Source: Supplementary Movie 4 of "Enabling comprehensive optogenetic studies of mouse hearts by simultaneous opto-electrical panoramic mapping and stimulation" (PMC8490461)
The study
The authors build a cup of 294 optical fibers and 64 electrodes that surrounds the ventricles of an isolated, perfused mouse heart, to record from and stimulate it with light or electricity.

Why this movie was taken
To test stimulation through a single fiber. The heart (Myh6-Cre/ReaChR) expresses ReaChR, a light-gated depolarizing channel, in cardiomyocytes. Light pulses: 590 nm, 5 ms, at 7 Hz. This is an animation reconstructed from electrode signals, not a camera view. Left: sinus rhythm; right: optical stimulation. Top: electrogram from electrode e55 (red boxes: atrial activation; moving red bar: current time; yellow arrows: presumably light pulses) and clock in ms. Center: activation wavefront on six views of the ventricles (A angle, E elevation; small models: red left ventricle, blue right ventricle). Green sphere: e55; gray sphere, right side only: probably the stimulation site. Bottom: stereo and Mercator projections. The color scale is not labelled. Scale bar 3 mm (Mercator).

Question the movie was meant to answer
Where and when are the ventricles activated in sinus rhythm and during light delivery through one fiber, and do the two conditions differ?

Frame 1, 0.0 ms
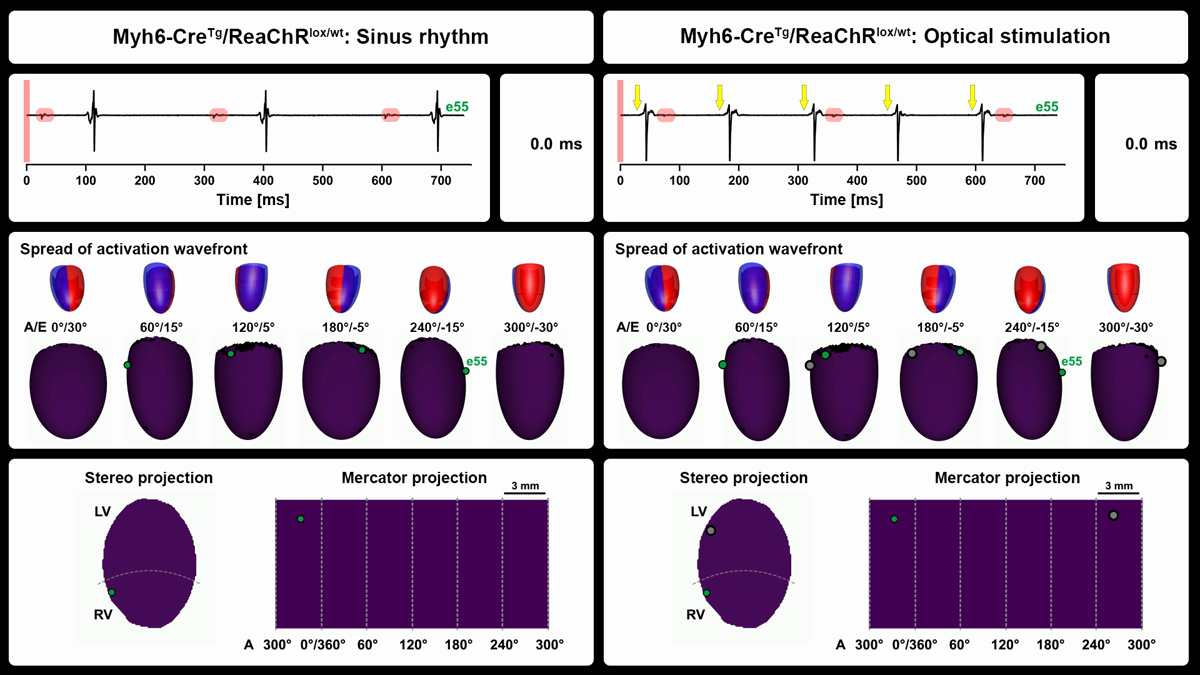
The ventricles are electrically quiet between beats on both sides: the whole epicardial map is at one uniform level, with no wavefront, and the clock is at 0 ms, before any deflection at e55.

In a normal heart, the sinus node excites the atria, the AV node delays the impulse, and the fast His-Purkinje network delivers it to many ventricular sites almost together. The printed sinus trace fits this: atrial activation near 30 ms precedes the ventricular complex near 113 ms, and beats recur about every 290 ms, roughly 205 per minute.

The experiment bypasses that route. Light should open ReaChR in a small patch of myocytes, probably at the left ventricular base; the inward cation current brings them to threshold, sodium channels fire, and gap junctions pass excitation from cell to cell. Ventricular complexes at e55, on the right ventricular side, follow each presumed pulse by roughly 15 ms and repeat about every 142 ms, matching 7 Hz. Their mostly negative shape differs from the sinus complex, suggesting a different direction of spread.

Atrial signals now follow every second ventricular beat, so the atria are not driving these beats. On the printed trace they come about 287-289 ms apart, close to the sinus interval and slightly longer than two paced cycles (284 ms), so they drift later after the ventricular complex. That leans toward an independent atrial rhythm, but 2:1 backward conduction that slows from beat to beat remains possible.

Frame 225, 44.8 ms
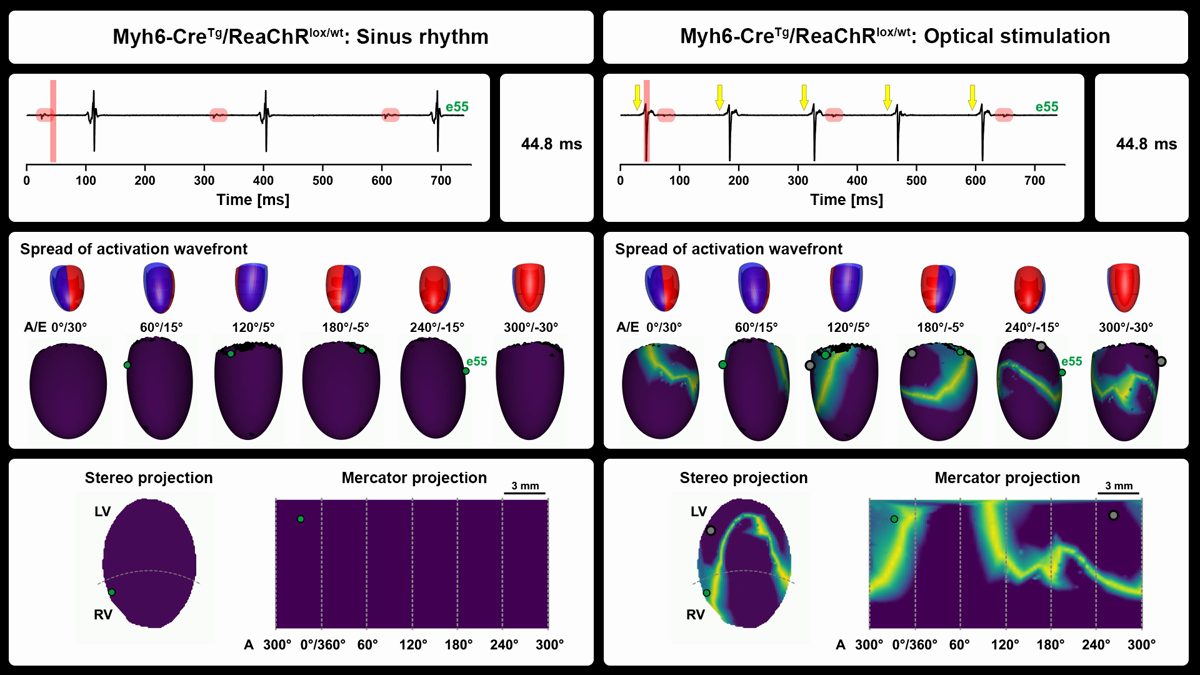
The light pulse has now set off a propagating wave in the left ventricle, while in sinus rhythm the ventricles still wait for the impulse. The fiber marker, at the left ventricular base, lights from about 29 to 31 ms; the myocytes beside it respond later, with faint signal from 32-34 ms and the front itself at about 35 ms. That lag of roughly 6 ms is probably the time ReaChR current needs to charge the myocytes to threshold.

A second basal left ventricular site, about 3.4 mm from the fiber on the side away from e55, fires only 1-2 ms later and before the tissue between them. That is too fast for ordinary cell-to-cell spread; light scattered to nearby tissue, a Purkinje path or interpolation between electrodes could explain it.

By 37.8 ms a front surrounds the whole region; by 44.8 ms it crosses the left ventricle toward the apex, with two limbs reaching around the base toward the right ventricle, one just past e55 and its sharp negative deflection. This broad spread fits excitation passed through gap junctions, well beyond the lit myocytes. The limbs seem to outpace the apical edge, perhaps through fiber orientation or Purkinje recruitment.

The uniform tissue behind the front has already fired; since only the front is mapped, it is probably still depolarized and refractory. The right ventricle between the limbs is not yet activated.

In sinus rhythm, atrial activation has passed but the ventricles stay quiet, as expected from AV-nodal delay.

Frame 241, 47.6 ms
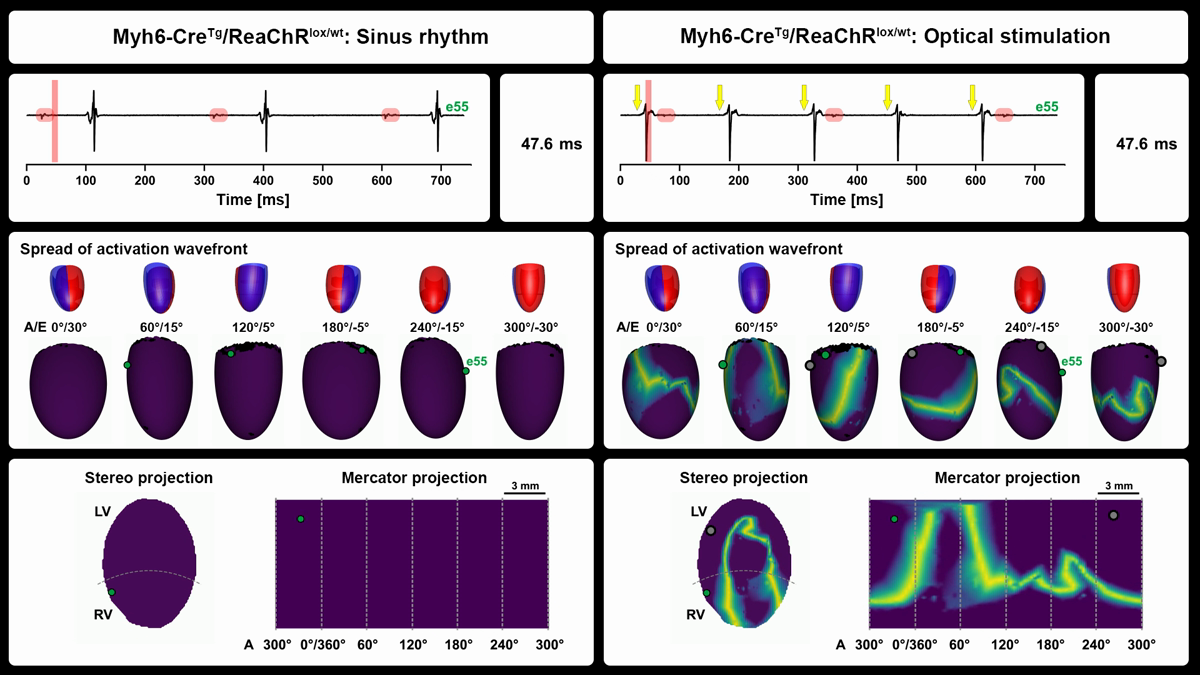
The two limbs of the light-triggered wave are closing on each other across the right ventricular base, leaving only a narrowing basal strip and a lower region that reaches the apex still unactivated. In 2.8 ms the basal gap shrinks from about 5 to 2.5 mm on the Mercator map, so each limb moves at roughly 0.5–0.7 m/s. The left ventricular edge creeps only a fraction of that toward the apex, which supports the earlier impression of faster travel around the base. Myocytes conduct faster along their length than across it, so fiber orientation probably contributes.

The left ventricular front is also kinked, with one segment lagging: perhaps locally slower conduction, or uneven electrode sampling. Weak, diffuse signal appears ahead of one limb in the lower right ventricle, possibly an early breakthrough from deeper muscle or Purkinje fibers, or simply interpolation. The front has now left e55 behind, matching the end of its sharp deflection.

The sinus-rhythm ventricles remain quiet, still consistent with AV-nodal delay.

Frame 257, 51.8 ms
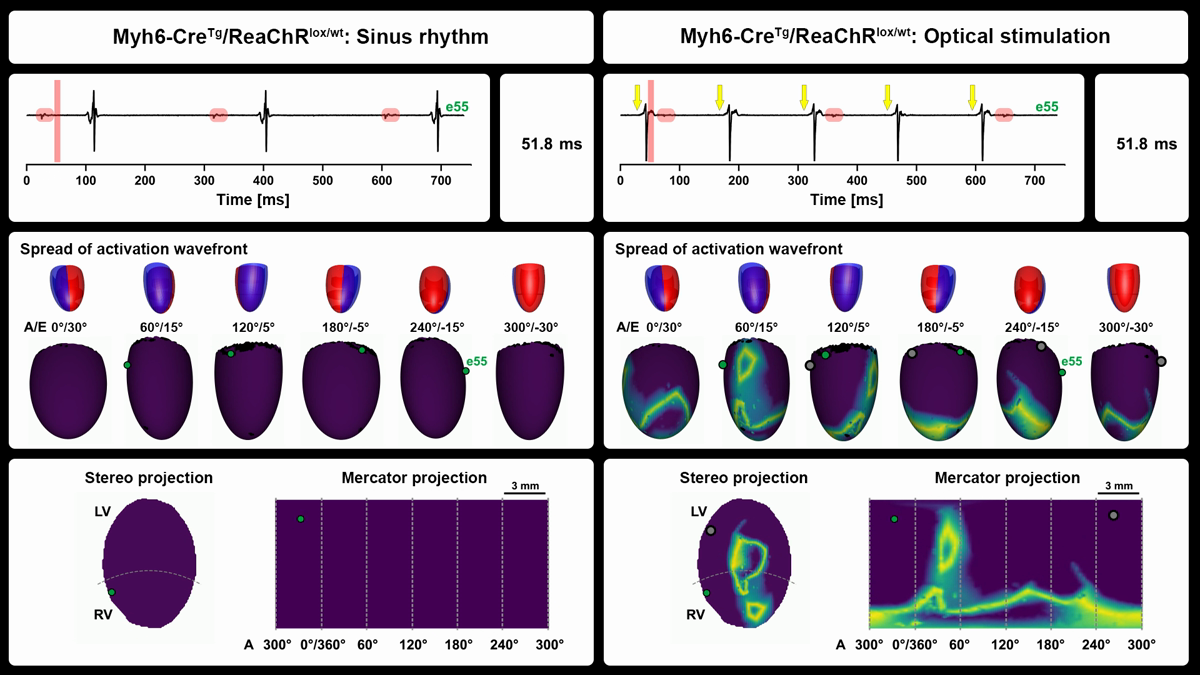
The two limbs of the light-triggered wave have met on the right ventricular free wall, far around the heart from the fiber. They join first at the base, then lower down, trapping an island of unactivated myocardium that is now shrinking from all sides. Where they meet, each front probably runs into refractory myocytes, so the waves extinguish each other and no re-entry is seen.

The lower junction forms where weak signal appeared earlier, so that patch really was about to fire. Its closure below the island fits an early breakthrough, though uneven sampling could also contribute.

Meanwhile the left ventricular front has advanced 1–2 mm and now encircles the apex as a closed ring, making the apex one of the last regions to fire. Its lagging segment has faded to a weak remnant as the kink smooths, consistent with delay rather than lasting block.

About 18 ms after the first clear tissue signal beside the fiber, and 22 ms after the light came on, roughly four fifths of the mapped surface has fired. The sinus-rhythm ventricles remain quiet.

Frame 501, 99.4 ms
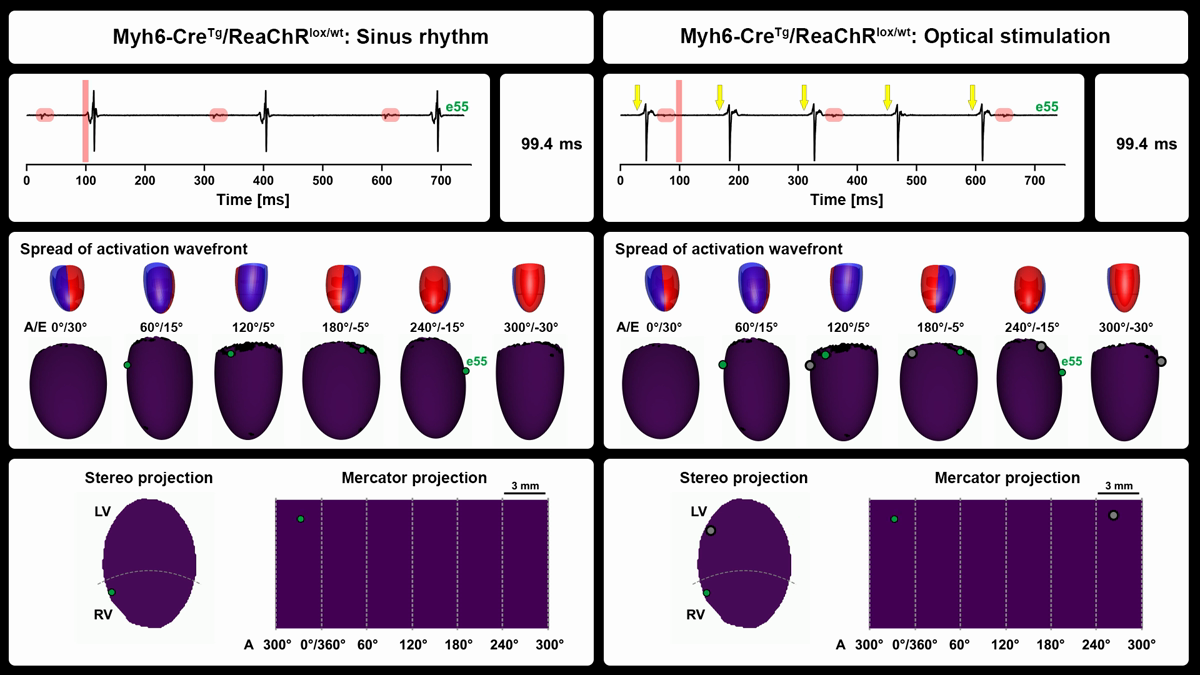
The light-triggered beat has run to completion, and the ventricles are back between activations. The apex and the right ventricular island, the last regions unactivated at 51.8 ms, finish by 58.8 ms, so the wave crossed the ventricular surface in about 25 ms from the first faint tissue signal, or about 28 ms from the start of the light. No front reappears afterward, supporting mutual extinction rather than re-entry. The uniform map shows only the absence of a wavefront, but mouse action potentials are short, so many myocytes are probably repolarizing or already excitable again.

The atria fired near 75 ms on the stimulated side, with no ventricular wave so far. At the sinus AV interval of about 80 ms, a response would be due near 155 ms, yet the printed trace shows none before the next light-driven beat. The paced wave may have entered the AV node backward and left it refractory, though this is not mapped.

The sinus-rhythm ventricles remain quiet 70 ms after atrial activation, just before their own complex.

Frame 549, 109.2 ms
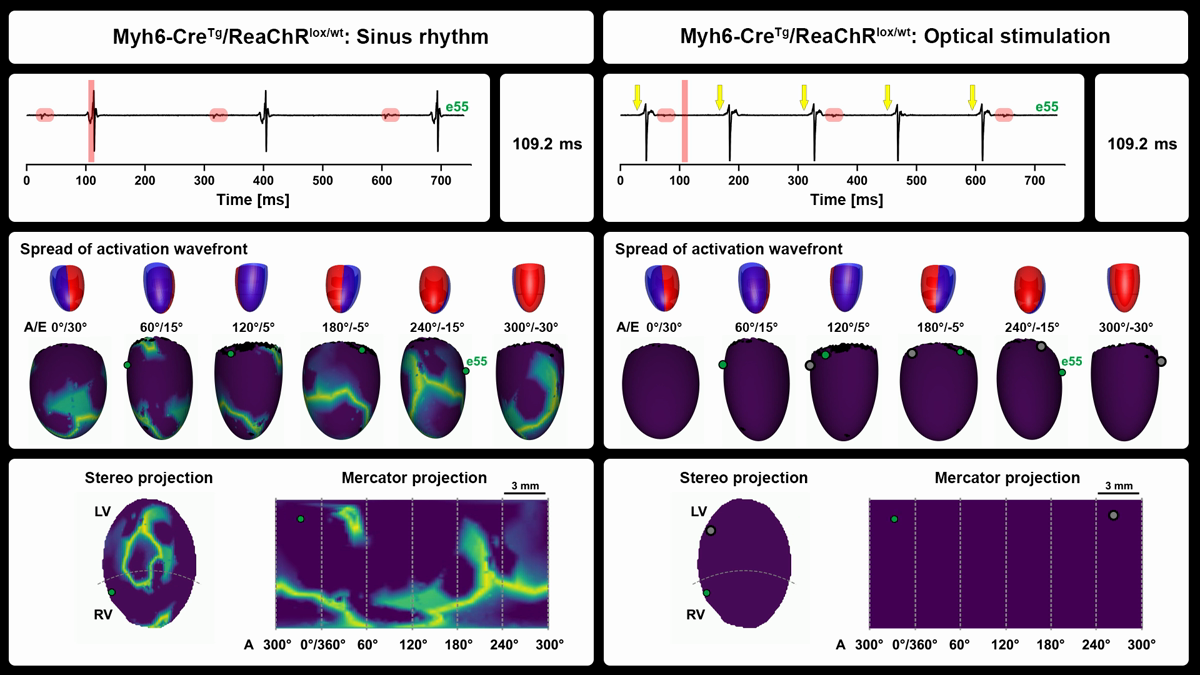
The sinus impulse has now come through the conduction system, and the ventricles activate from the inside out and from more than one place. About 75 ms after the atria, a broad patch of apical, mainly left ventricular epicardium lights at 103.6 ms and strengthens almost in place until 106.4 ms, rather than growing from a point. That fits Purkinje fibers exciting the inner wall over a wide area, so that the wave reaches the surface nearly everywhere there at once, though the endocardium is not mapped.

By 107.8 ms the patch has become a ring-shaped front moving toward the base, with a branch climbing the left ventricle. A separate site appears at the basal right ventricle by 106.4 ms, ahead of that front, probably a breakthrough from the right bundle's network.

This order contrasts with the light-triggered beat, where one basal site fired first and the apex was among the last regions. The optically paced ventricles remain quiet.

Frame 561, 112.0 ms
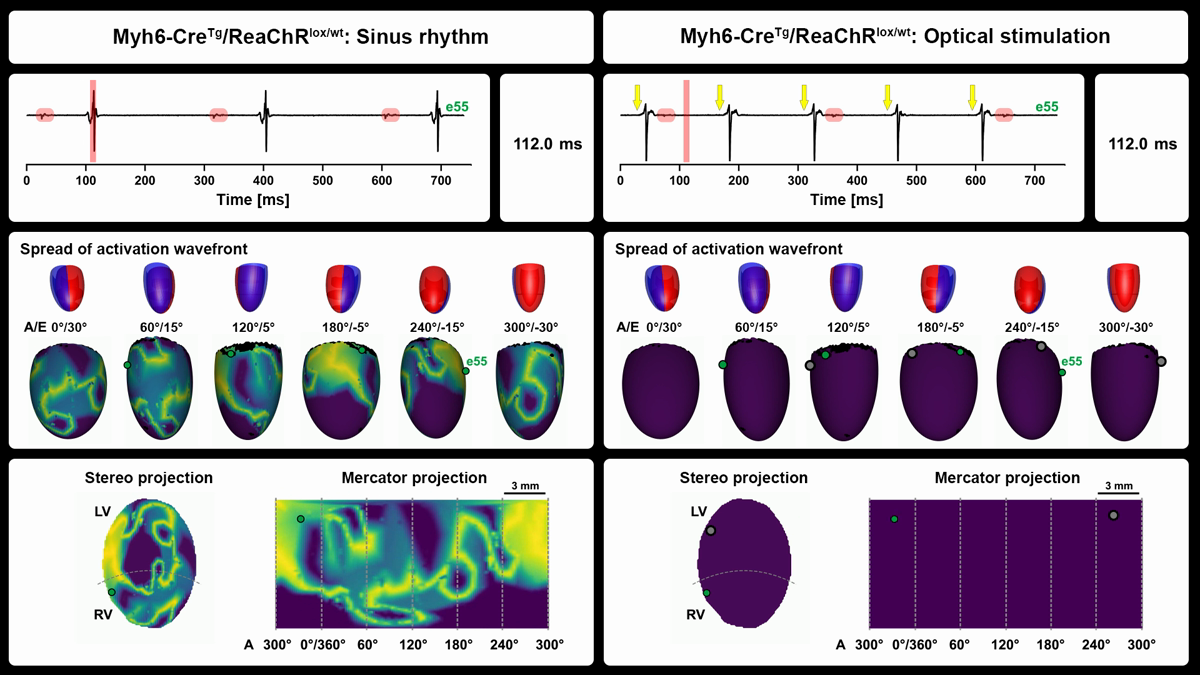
The ventricles are now activating almost everywhere at once in sinus rhythm, as expected when the Purkinje network delivers the impulse to a wide area of inner wall. Between 109.2 and 112.0 ms, the basal left ventricle, extending toward e55, strengthens largely in place from faint signal over roughly 5 mm. The apical front beneath it advances only modestly, so a wave sweeping along the surface at the 0.5–0.7 m/s estimated in the paced beat could not cover that area in time. Near-simultaneous breakthrough through the wall is more likely, though interpolation between electrodes may broaden it.

The early basal right ventricular site also enlarges and approaches the apical front. Fronts now enclose small pockets of myocardium that probably have yet to fire, including one on the left ventricle. Activation reaches e55 as its sharp complex begins, linking map and electrogram.

The light-paced ventricles remain quiet between pulses.

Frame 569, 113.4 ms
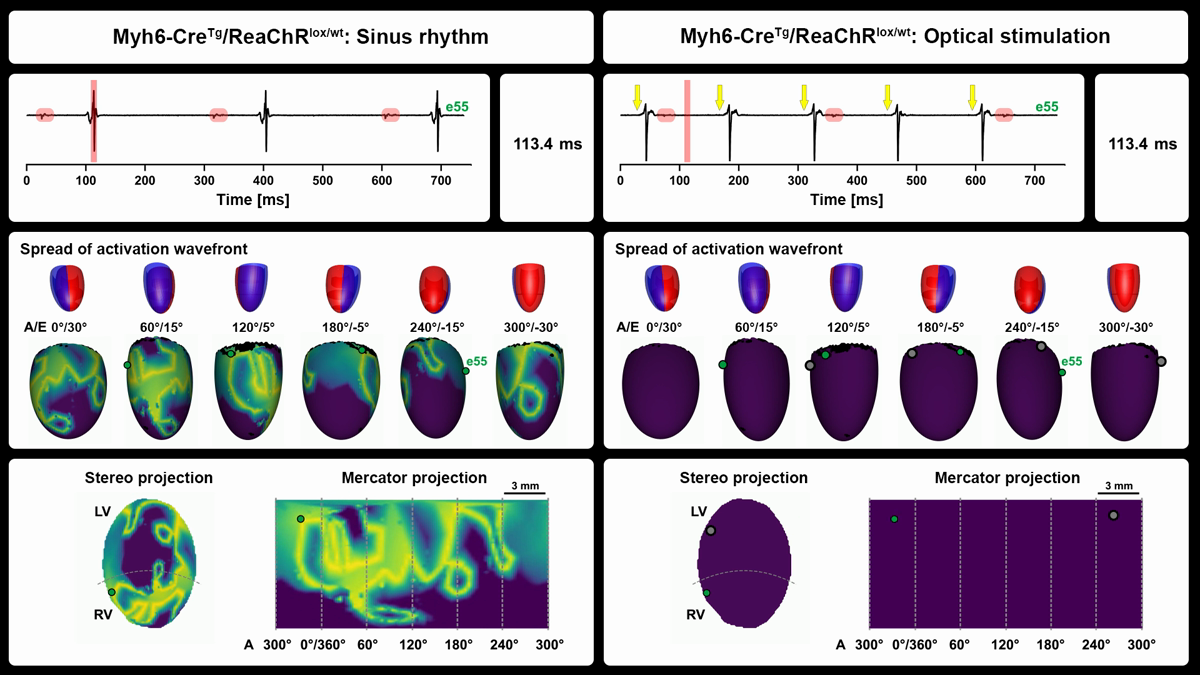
The sinus beat's activation is now shifting from the left ventricular base to the right ventricle. Over 1.4 ms, the broad basal left ventricular region dims largely in place, its lower edge barely moving. This supports the earlier reading of near-simultaneous breakthrough rather than a wave sweeping along the surface.

Across the right ventricular free wall, the myocardium between the early basal site and the apical front brightens over several millimeters, joining them. Surface conduction at the paced-beat speed would cover only about 1 mm, so Purkinje-driven waves are probably reaching this thin wall from inside as well, though interpolation may blur the gap.

The enclosed pockets are filling inward: the left ventricular ring tightens and the unlit strip near e55 narrows and gains signal. These are probably late-firing myocytes reached by surrounding fronts. The quiet pocket at the basal right ventricle is different: it lies over the early site and widens, so it is mostly tissue that has already fired. A front lies beside e55 during its sharp complex.

The light-paced ventricles remain quiet.

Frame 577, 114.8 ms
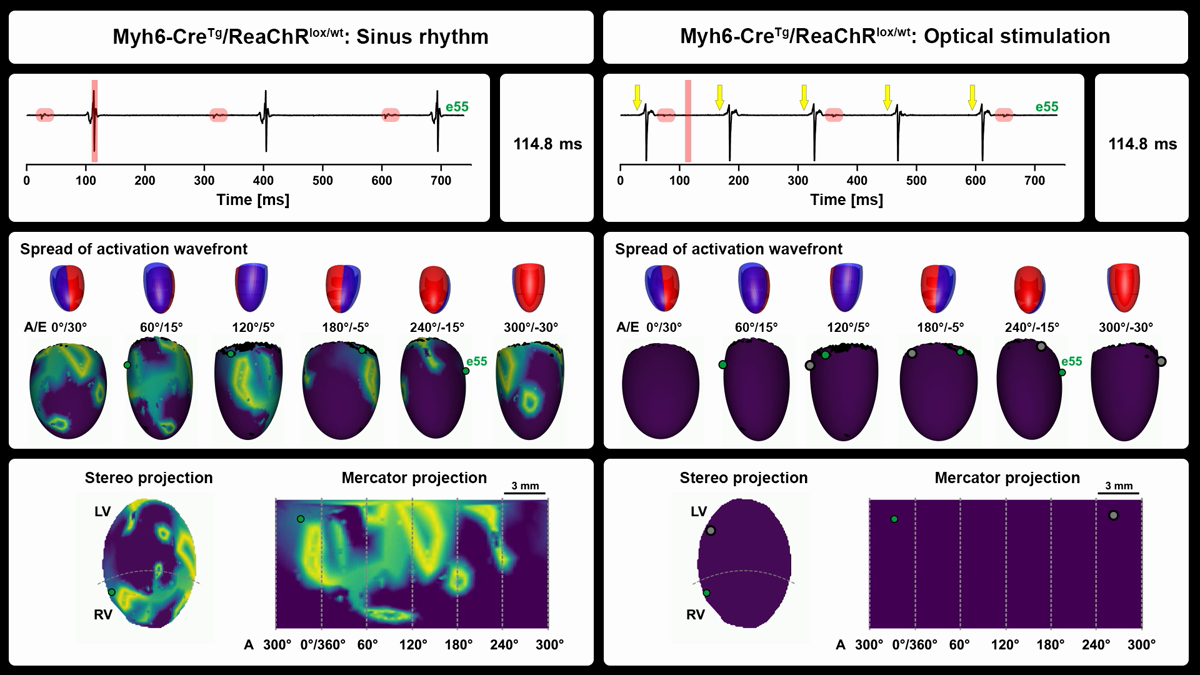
The sinus beat is finishing, and its last surface myocytes are being reached by converging fronts. The broad basal left ventricular signal, already dimming at 113.4 ms, is now nearly gone, and the tissue joining the right ventricular sites fades over several millimeters. Both areas vanish in place, as expected if they fired almost together.

The remaining pockets behave differently. The strip beside e55 fills inward, its e55-side edge moving about 0.7 mm in 1.4 ms (roughly 0.5 m/s), matching the paced wave. Gap-junction conduction probably completes these gaps, with fronts ending by collision. The left ventricular ring contracts to a spot, the neighboring wedge toward the right ventricle narrows, and the small near-apical pocket closes. The front has left e55 as its sharp complex ends.

The already fired core of the early basal right ventricular site keeps widening, as expected behind an outward-moving front.

The light-paced ventricles remain quiet.

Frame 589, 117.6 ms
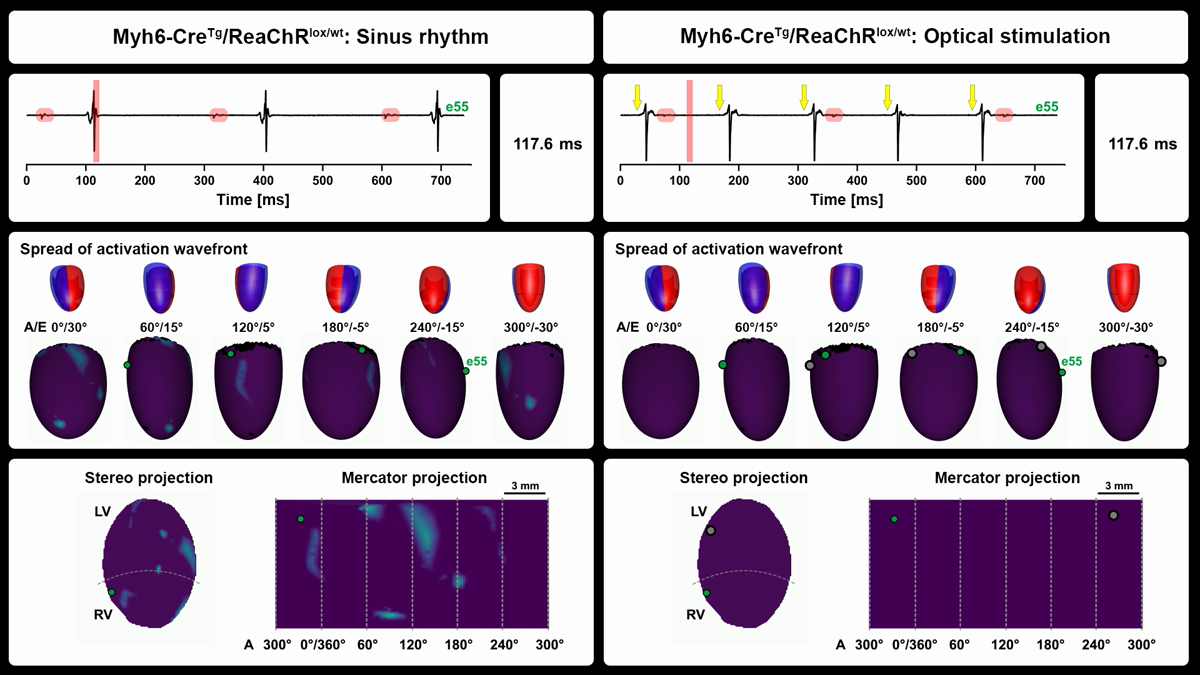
The sinus beat has almost finished activating the ventricular surface: nearly all myocytes have fired, and only small remnants of front remain where the last tissue was reached. Between 114.8 and 117.6 ms, the broad signal joining the ventricles fades first. What persists is weak and lies mainly in the late pockets identified earlier: the strip beside e55, the wedge toward the right ventricle, the left ventricular spot and the near-apical pocket, plus a small basal patch. These dim and shrink in place rather than launching new fronts, as expected if converging waves have met and run into refractory neighbors. Each site stays lit for about 4–6 ms in this map, which prolongs the fading.

The surface therefore needed only about 14 ms from the first apical patch at 103.6 ms, a little over half the roughly 25 ms of the light-triggered beat. Many Purkinje-fed starting sites leave short distances for cell-to-cell conduction, whereas a wave from one fiber must travel around the heart.

The light-paced ventricles remain quiet, awaiting the next pulse.

